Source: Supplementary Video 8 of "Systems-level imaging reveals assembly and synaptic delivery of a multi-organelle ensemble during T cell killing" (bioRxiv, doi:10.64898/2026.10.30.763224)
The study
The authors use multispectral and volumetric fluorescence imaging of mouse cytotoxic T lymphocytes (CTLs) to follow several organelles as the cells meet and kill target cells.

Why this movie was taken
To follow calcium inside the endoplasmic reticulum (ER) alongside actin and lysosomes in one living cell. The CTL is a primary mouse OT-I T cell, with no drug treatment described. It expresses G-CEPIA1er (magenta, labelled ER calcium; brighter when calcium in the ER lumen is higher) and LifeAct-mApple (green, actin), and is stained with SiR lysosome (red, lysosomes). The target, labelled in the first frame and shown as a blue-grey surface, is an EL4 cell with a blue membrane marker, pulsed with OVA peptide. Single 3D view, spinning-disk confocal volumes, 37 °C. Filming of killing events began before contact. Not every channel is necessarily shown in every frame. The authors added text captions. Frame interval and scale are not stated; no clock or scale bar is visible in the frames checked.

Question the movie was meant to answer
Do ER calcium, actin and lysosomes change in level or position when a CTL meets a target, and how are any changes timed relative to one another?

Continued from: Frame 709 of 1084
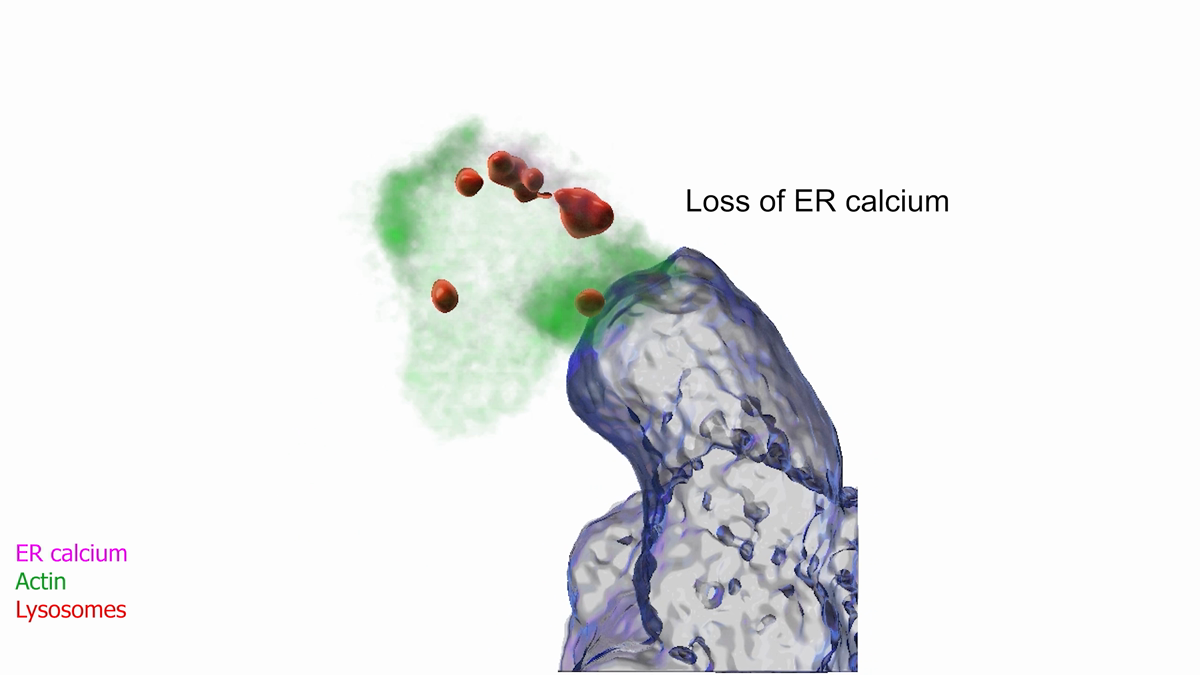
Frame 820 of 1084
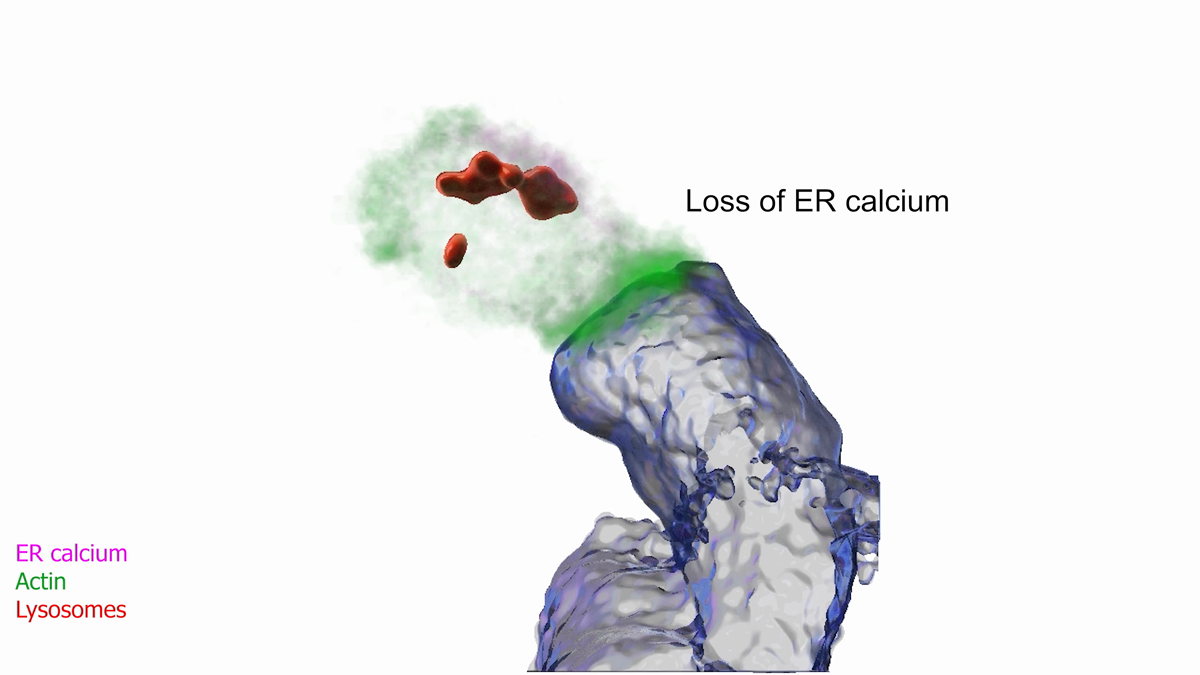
The CTL is consolidating its contact with the EL4 cell into a synapse while its ER calcium signal stays low. LifeAct-mApple now forms a continuous band along the target's end, which has flattened from a convex bulge, and the opposite actin patch and the lobe hanging beside the contact have receded. Receptor-driven, Arp2/3-dependent actin assembly probably spreads the CTL's membrane over the target. Seen nearly edge-on, the band cannot show whether actin has cleared from its centre.

The lysosomes have gathered into a tighter group, probably around the centrosome, and in projection this group lies farther from the target than the large mass did before. Gathering therefore comes without any approach. In other CTLs, granules likewise collapse onto the centrosome before it reaches the synapse [PMC4448150]. The lysosome that overlapped the contact is no longer there; it may have joined the cluster or fallen below detection, so its loss is not evidence of secretion. Only faint G-CEPIA1er remains beside the mass, with no convincing refill. ER calcium signal loss and actin enrichment therefore both precede lysosome delivery, while sustained Orai1 entry could keep cytosolic calcium high, though it is unmeasured.

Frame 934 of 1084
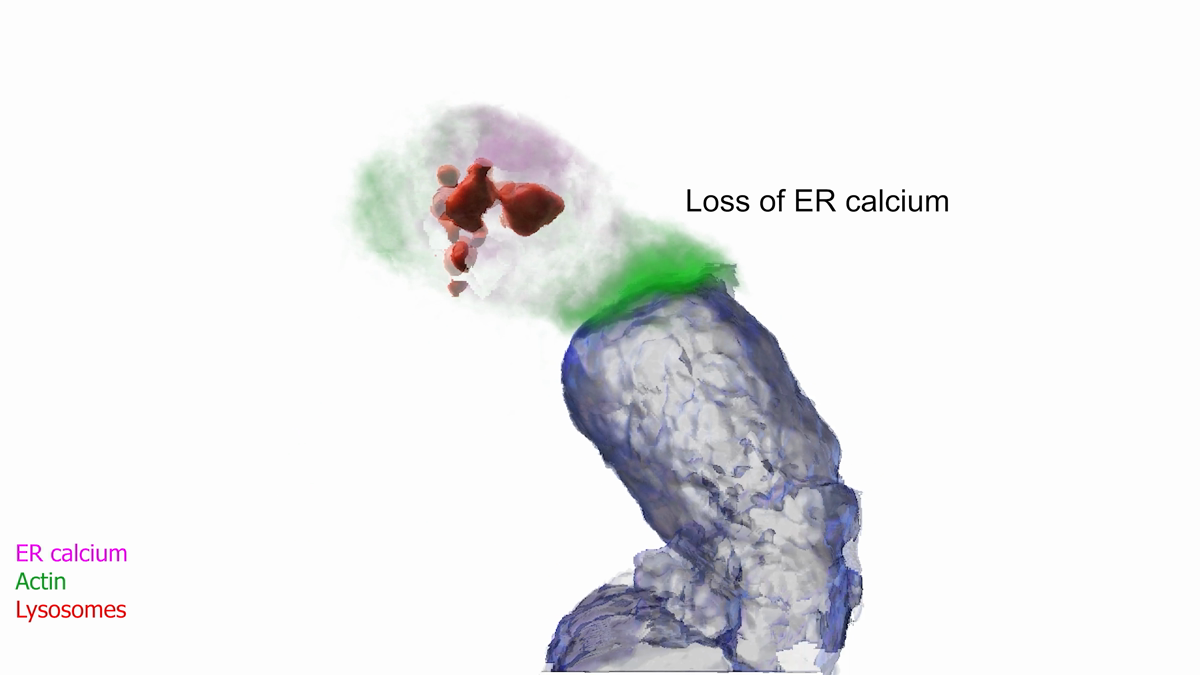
The CTL is strengthening its actin-rich synapse while its lysosomes still wait away from it. LifeAct-mApple is brighter along the EL4 cell's end and extends deeper into the CTL, consistent with continued actin assembly under receptor signalling. No central clearing is visible, though this near edge-on view could hide it.

The G-CEPIA1er haze beside the lysosomes is broader and several times stronger than the trace left after release, although still far below the pre-contact level. It may reflect partial SERCA refilling or ER gathering there. A rise of either kind is not what bleaching would produce, so it weakens bleaching as the sole cause of the earlier loss.

The lysosomes have rearranged into a compact group with a short trail, without a clear net advance to the synapse. Ghosted outlines suggest two time points are blended, so their number and apparent splitting are unreliable, and the ER rise is probably not shown at full strength. Actin build-up continues to run ahead of granule delivery. The target's straighter flank is not evidence of killing.

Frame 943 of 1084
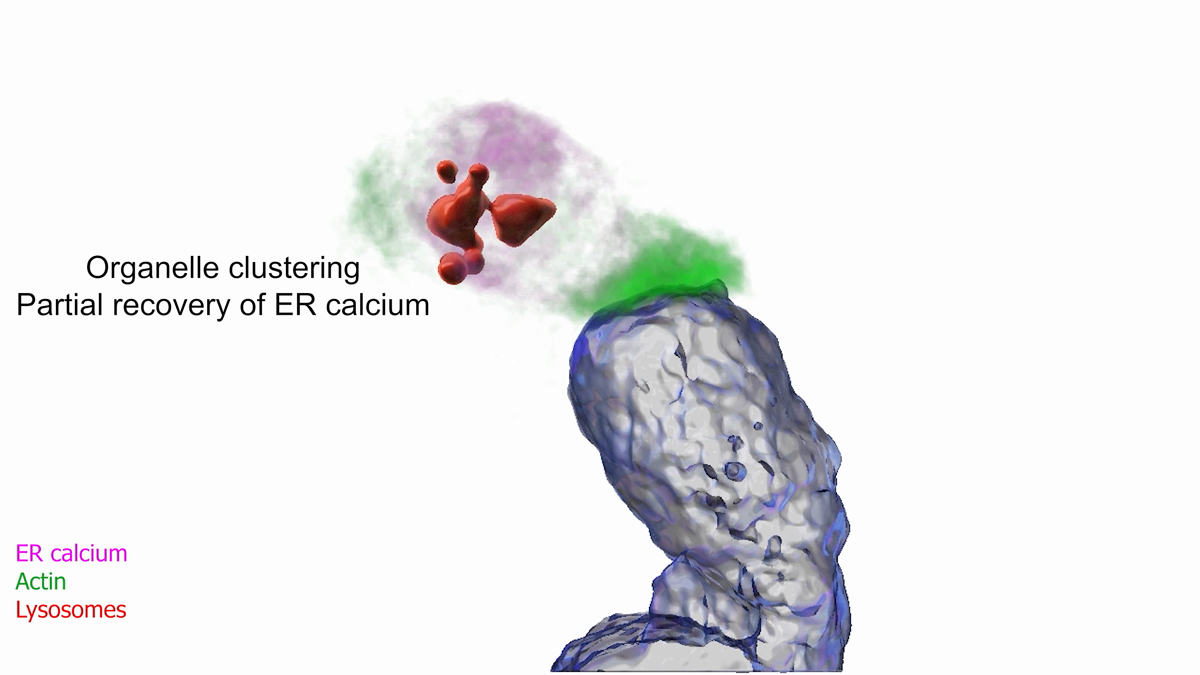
The CTL appears to have partly recharged its ER store while its lysosomes remain clustered away from the synapse. G-CEPIA1er is now clearly seen on two sides of the lysosome group, far above the trace left after release but only about a fifth of the displayed three-channel pre-contact signal. The likely mechanism is SERCA pumping in calcium that enters through Orai1, although neither is imaged. The authors' caption calls this partial recovery, yet the same image was captioned as calcium loss just before, so the wording does not mark a moment when refilling began. The rise makes bleaching unlikely as the sole cause of the earlier loss. ER gathering around the lysosomes could still contribute, because denser ER also raises the signal.

The lysosomes form two large masses with a few small neighbours, so the division I called unreliable in the blended view is real, though touching lysosomes may be rendered as one. The group has not clearly advanced. LifeAct-mApple stays thick against the EL4 cell with no visible clearing, while the opposite patch is weaker. Partial recovery of the signal is therefore seen before bulk lysosome delivery, and the target shows no clear sign of death.

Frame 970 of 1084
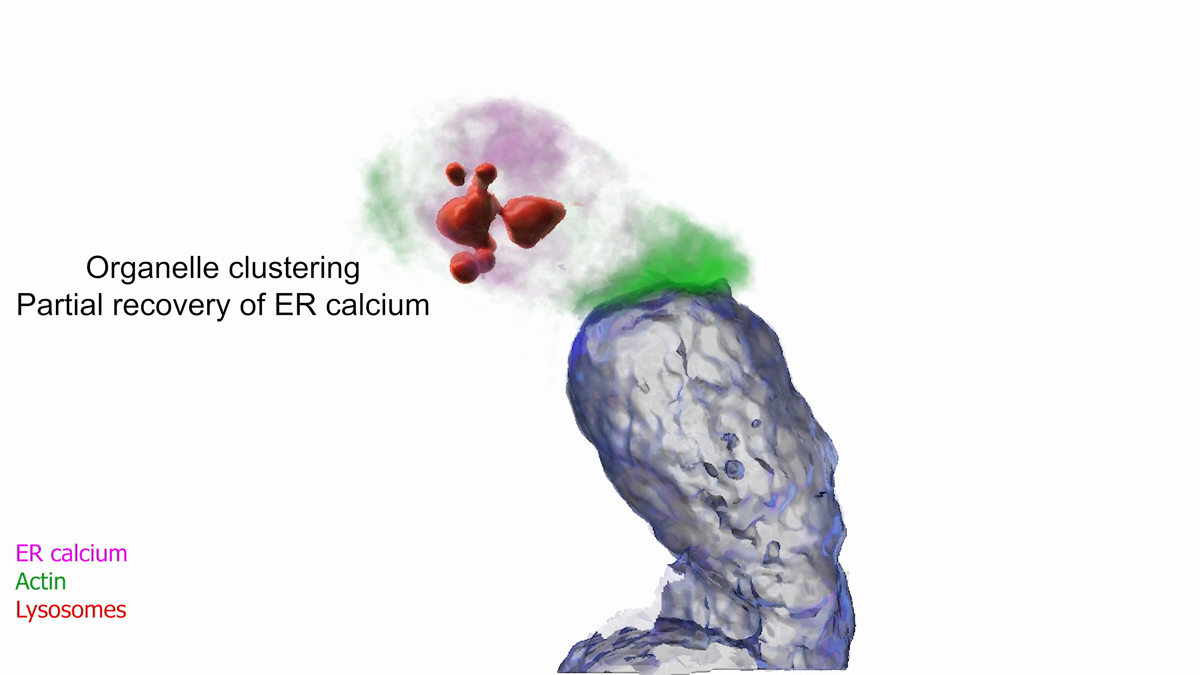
Neither the CTL nor the EL4 cell visibly changes its biological state. The lysosome group, ER signal, actin band and target pits all hold still from the same angle, so this is the same partial-recovery time point. A faint fading at the target's base suggests the picture is just beginning to blend into a later time point, so no slight difference here should be read as movement. The unchanged G-CEPIA1er signal does not show that refilling has stalled, and the lysosomes have not been transported toward the synapse.

The held view still shows a wide, lysosome-free stretch of CTL between the group and the interface. Seen from only one direction, it cannot say how much separation there is in depth. The recovering ER signal flanks the lysosomes rather than the actin, as expected if ER and lysosomes share a region around the centrosome, though that is unmarked. LifeAct-mApple remains dense against the EL4 cell. It thins toward the edge nearer the lysosomes, but a thin margin is not central clearing, so the synapse still shows no sign of having opened for granule delivery.

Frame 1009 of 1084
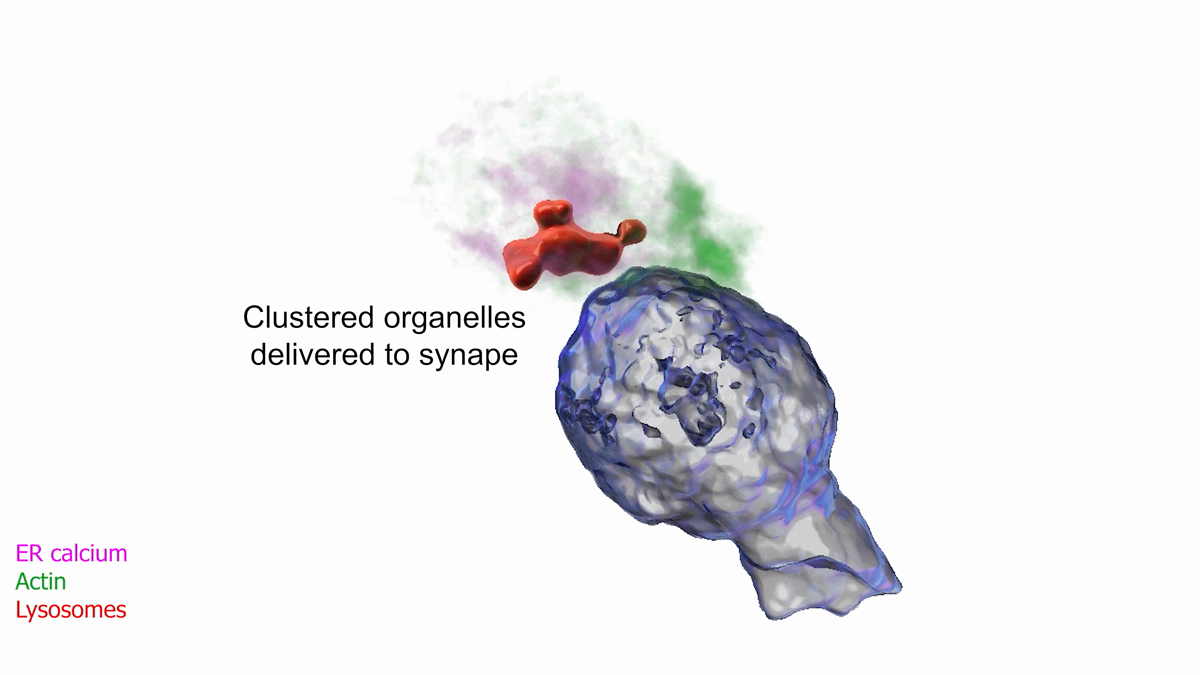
The CTL is now delivering its lysosomes to the synapse as a group, in two visible steps. First, the leading lysosomes closed most of the wide gap while a small pair trailed behind. Then the trailing pair joined and all fused in outline into one branched mass just off the EL4 cell's end. In other CTLs, the centrosome moves to the synapse and brings clustered granules with it as a single bolus [PMC4448150]; moving together fits that, though the centrosome is unmarked.

LifeAct-mApple at the contact roughly halved in the same step that brought the lysosomes forward, so which came first is not resolved. In other CTLs, the centrosome leaves the uropod as actin clears from the synapse [PMC4448150]. Actin now persists mainly as a patch on one flank, with only faint signal near the lysosomes. This is probably actin clearing where granules will dock, but a complete ring is not visible and the contact may also have shifted.

The partly recovered G-CEPIA1er signal has moved with the lysosomes, while the rear of the CTL is paler and the displayed total has fallen rather than risen. ER gathering therefore probably contributes to the local signal, and refilling shows no further progress. ER calcium loss thus precedes partial recovery, then actin thinning and delivery together. Secretion is not shown, and the target's rounder body and larger pits do not prove killing.

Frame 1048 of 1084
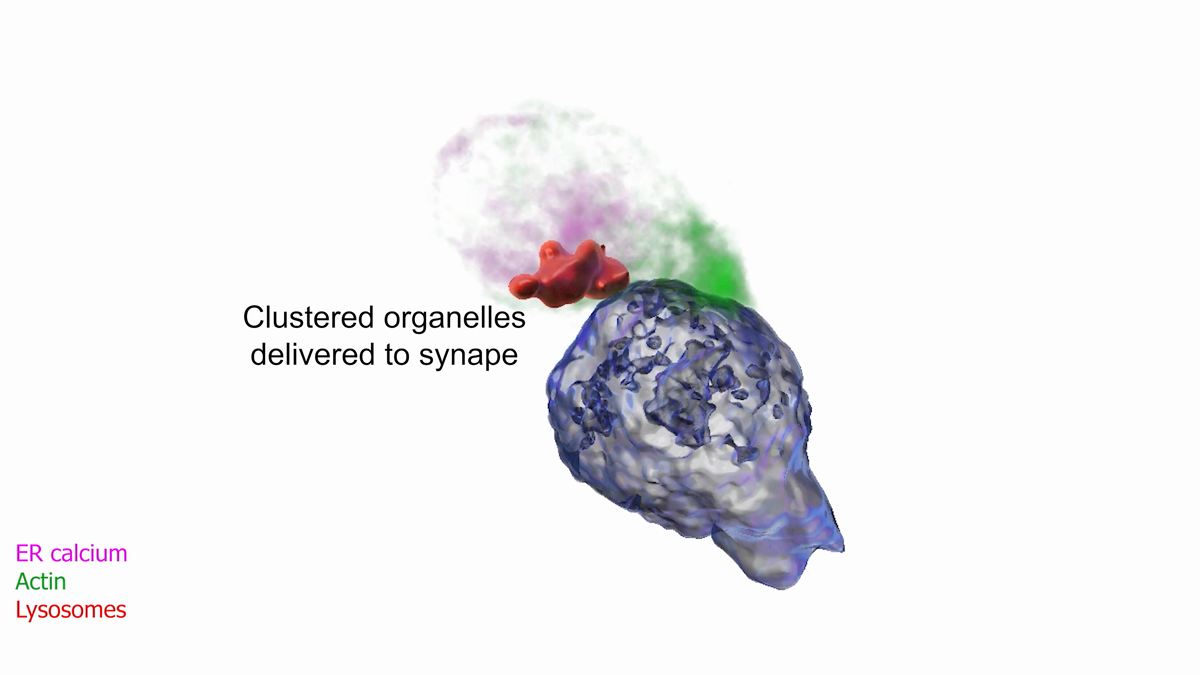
The CTL is bringing its lysosomes the last short distance to the synapse. The branched group has drawn into a denser mass whose near edge now abuts the EL4 membrane in this projection, as expected if the lysosomes converge on a centrosome close to the synapse, though that is unmarked. They still overlap and no loss is evident, so contact does not establish docking or secretion.

LifeAct-mApple remains sparse beside the lysosomes but dense against the target's opposite shoulder. This fits delivery into an actin-poor part of the contact, but the one-sided patch weakens my suggestion of central clearing; the contact may simply be lopsided.

G-CEPIA1er signal stays just behind the lysosomes, so ER and lysosomes have advanced together. A faint ER rim is also clearer at the CTL's rear, which modestly favours some wider refilling, still well below the pre-contact level. The EL4 surface is more pitted and its narrow extension shorter, but reconstruction and a volume edge could explain both; killing remains unproven.

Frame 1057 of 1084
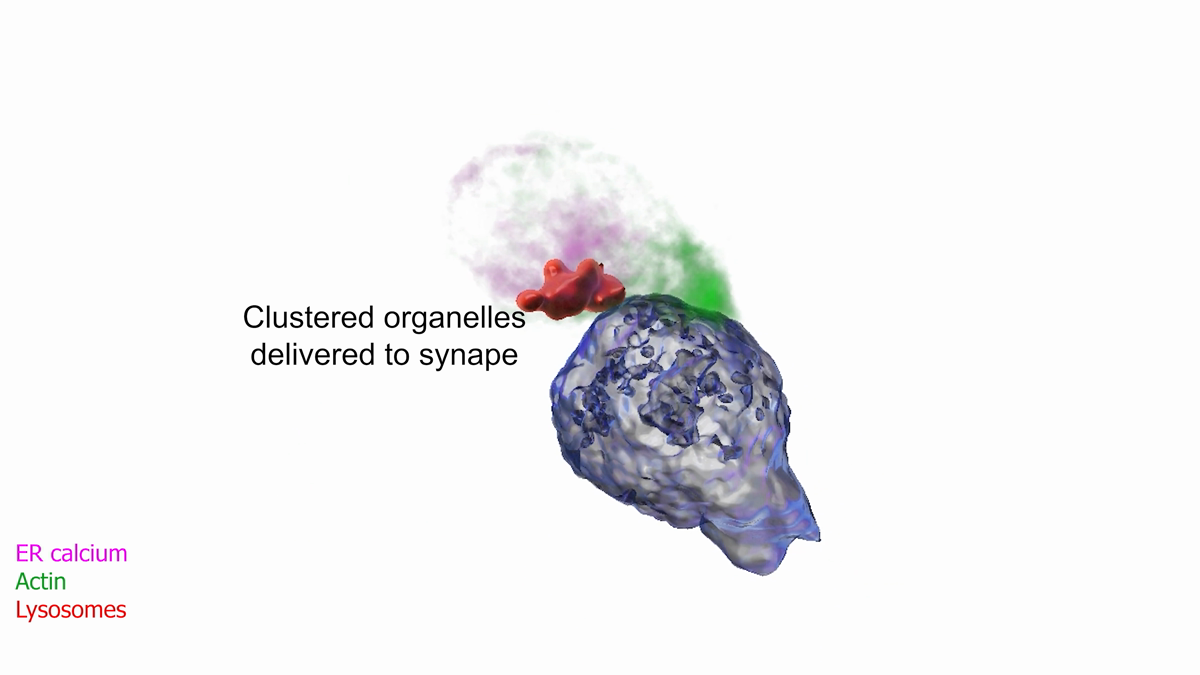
Neither the CTL nor the EL4 cell visibly changes its biological state. The lysosome mass, ER haze, actin patch and target pits all keep their form and spacing while both cells shrink together, so this is most likely the same delivery time point seen from farther away. The smaller target is therefore not apoptotic shrinkage, and the lysosomes' steady size is not evidence that secretion has been withheld.

The arrangement still fits delivery to an actin-poor part of the contact: the lysosomes abut the target on one side, LifeAct-mApple is dense against the opposite shoulder, and the G-CEPIA1er signal lies just behind the lysosomes. Because the viewing angle barely changes, their contact with the target membrane gains no independent support in depth. Partial store recovery before delivery remains the best-supported order, while docking, secretion and killing are still not shown.

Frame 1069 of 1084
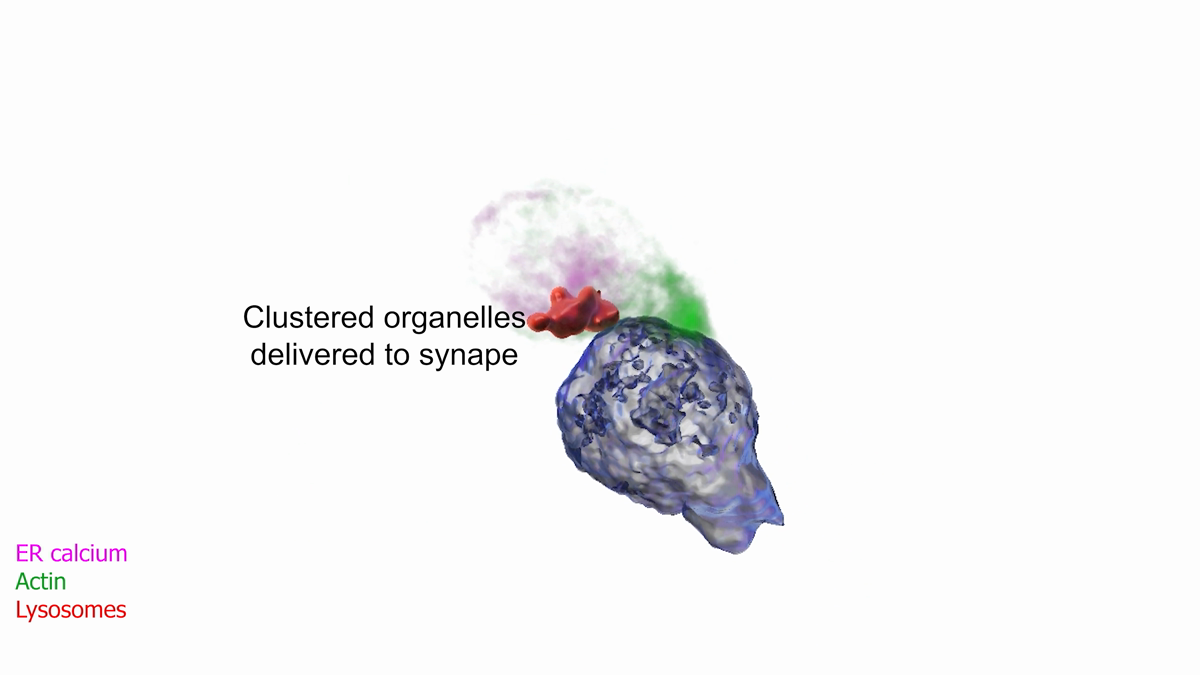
The CTL and the EL4 cell again show no biological change. The lysosome mass, ER haze, actin patch and target pits keep their relative places while everything shrinks together, so this is most likely the same delivery time point seen from still farther away. It therefore adds nothing about how long lysosomes dwell at the synapse, or whether the store keeps refilling.

The whole-cell view does limit what "delivered" can mean. Only one end of the lysosome mass meets the EL4 membrane in this projection, and the rest lies beside the target's shoulder, with LifeAct-mApple dense on the opposite side. The CTL has probably brought its lysosomes to one side of a lopsided contact, although a tilted synapse could look the same. The supported order remains store release with actin enrichment, partial ER calcium recovery, then actin thinning and grouped lysosome delivery. Which of calcium and actin changed first, and whether granules were secreted, remain unresolved.

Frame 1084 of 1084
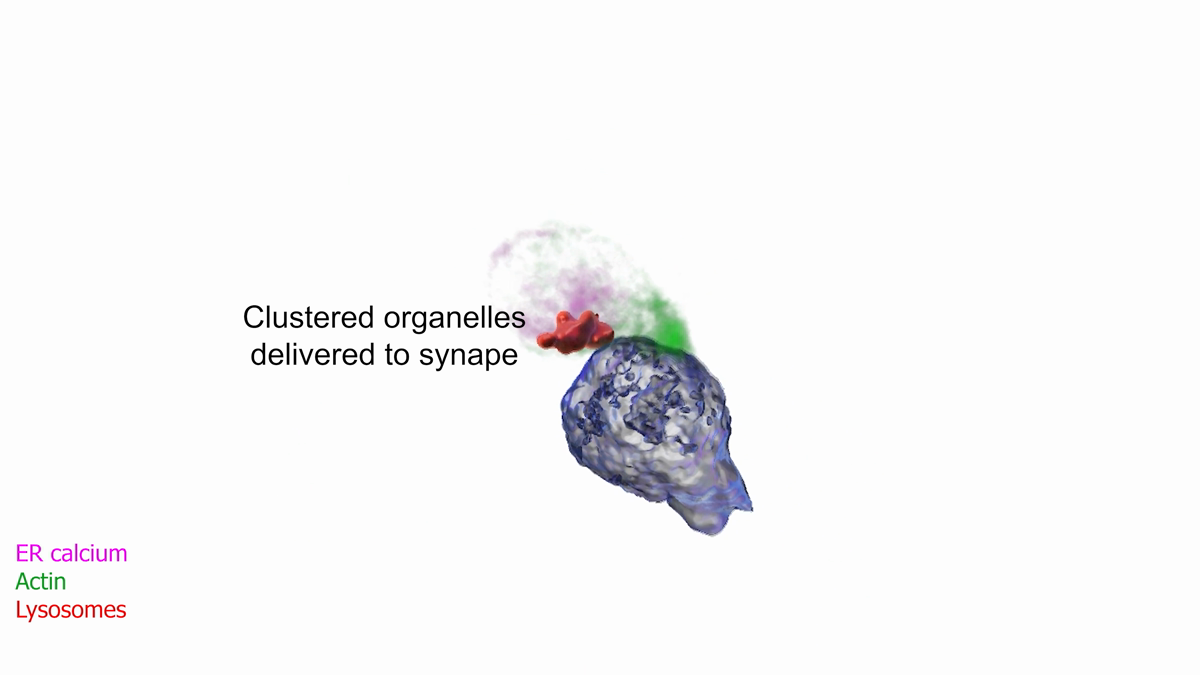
Neither the CTL nor the EL4 cell changes before the movie ends. The lysosome mass, the ER haze behind it, the actin patch and the target's pits all keep their proportions while the cells shrink together, so this is most likely still the delivery time point, seen from farther away.

The recording therefore stops with the CTL's lysosomes grouped against one side of the contact, beside actin-poor membrane, and its ER calcium signal still well below the pre-contact level. If that low signal reflects an incompletely filled store, STIM1 could still be holding Orai1 open as granules arrive, supplying calcium for secretion; this is a guess, since cytosolic calcium was not imaged. One cell shown at selected time points gives an order of events, but cannot show that store release or recovery causes delivery. Secretion and target death remain unseen.

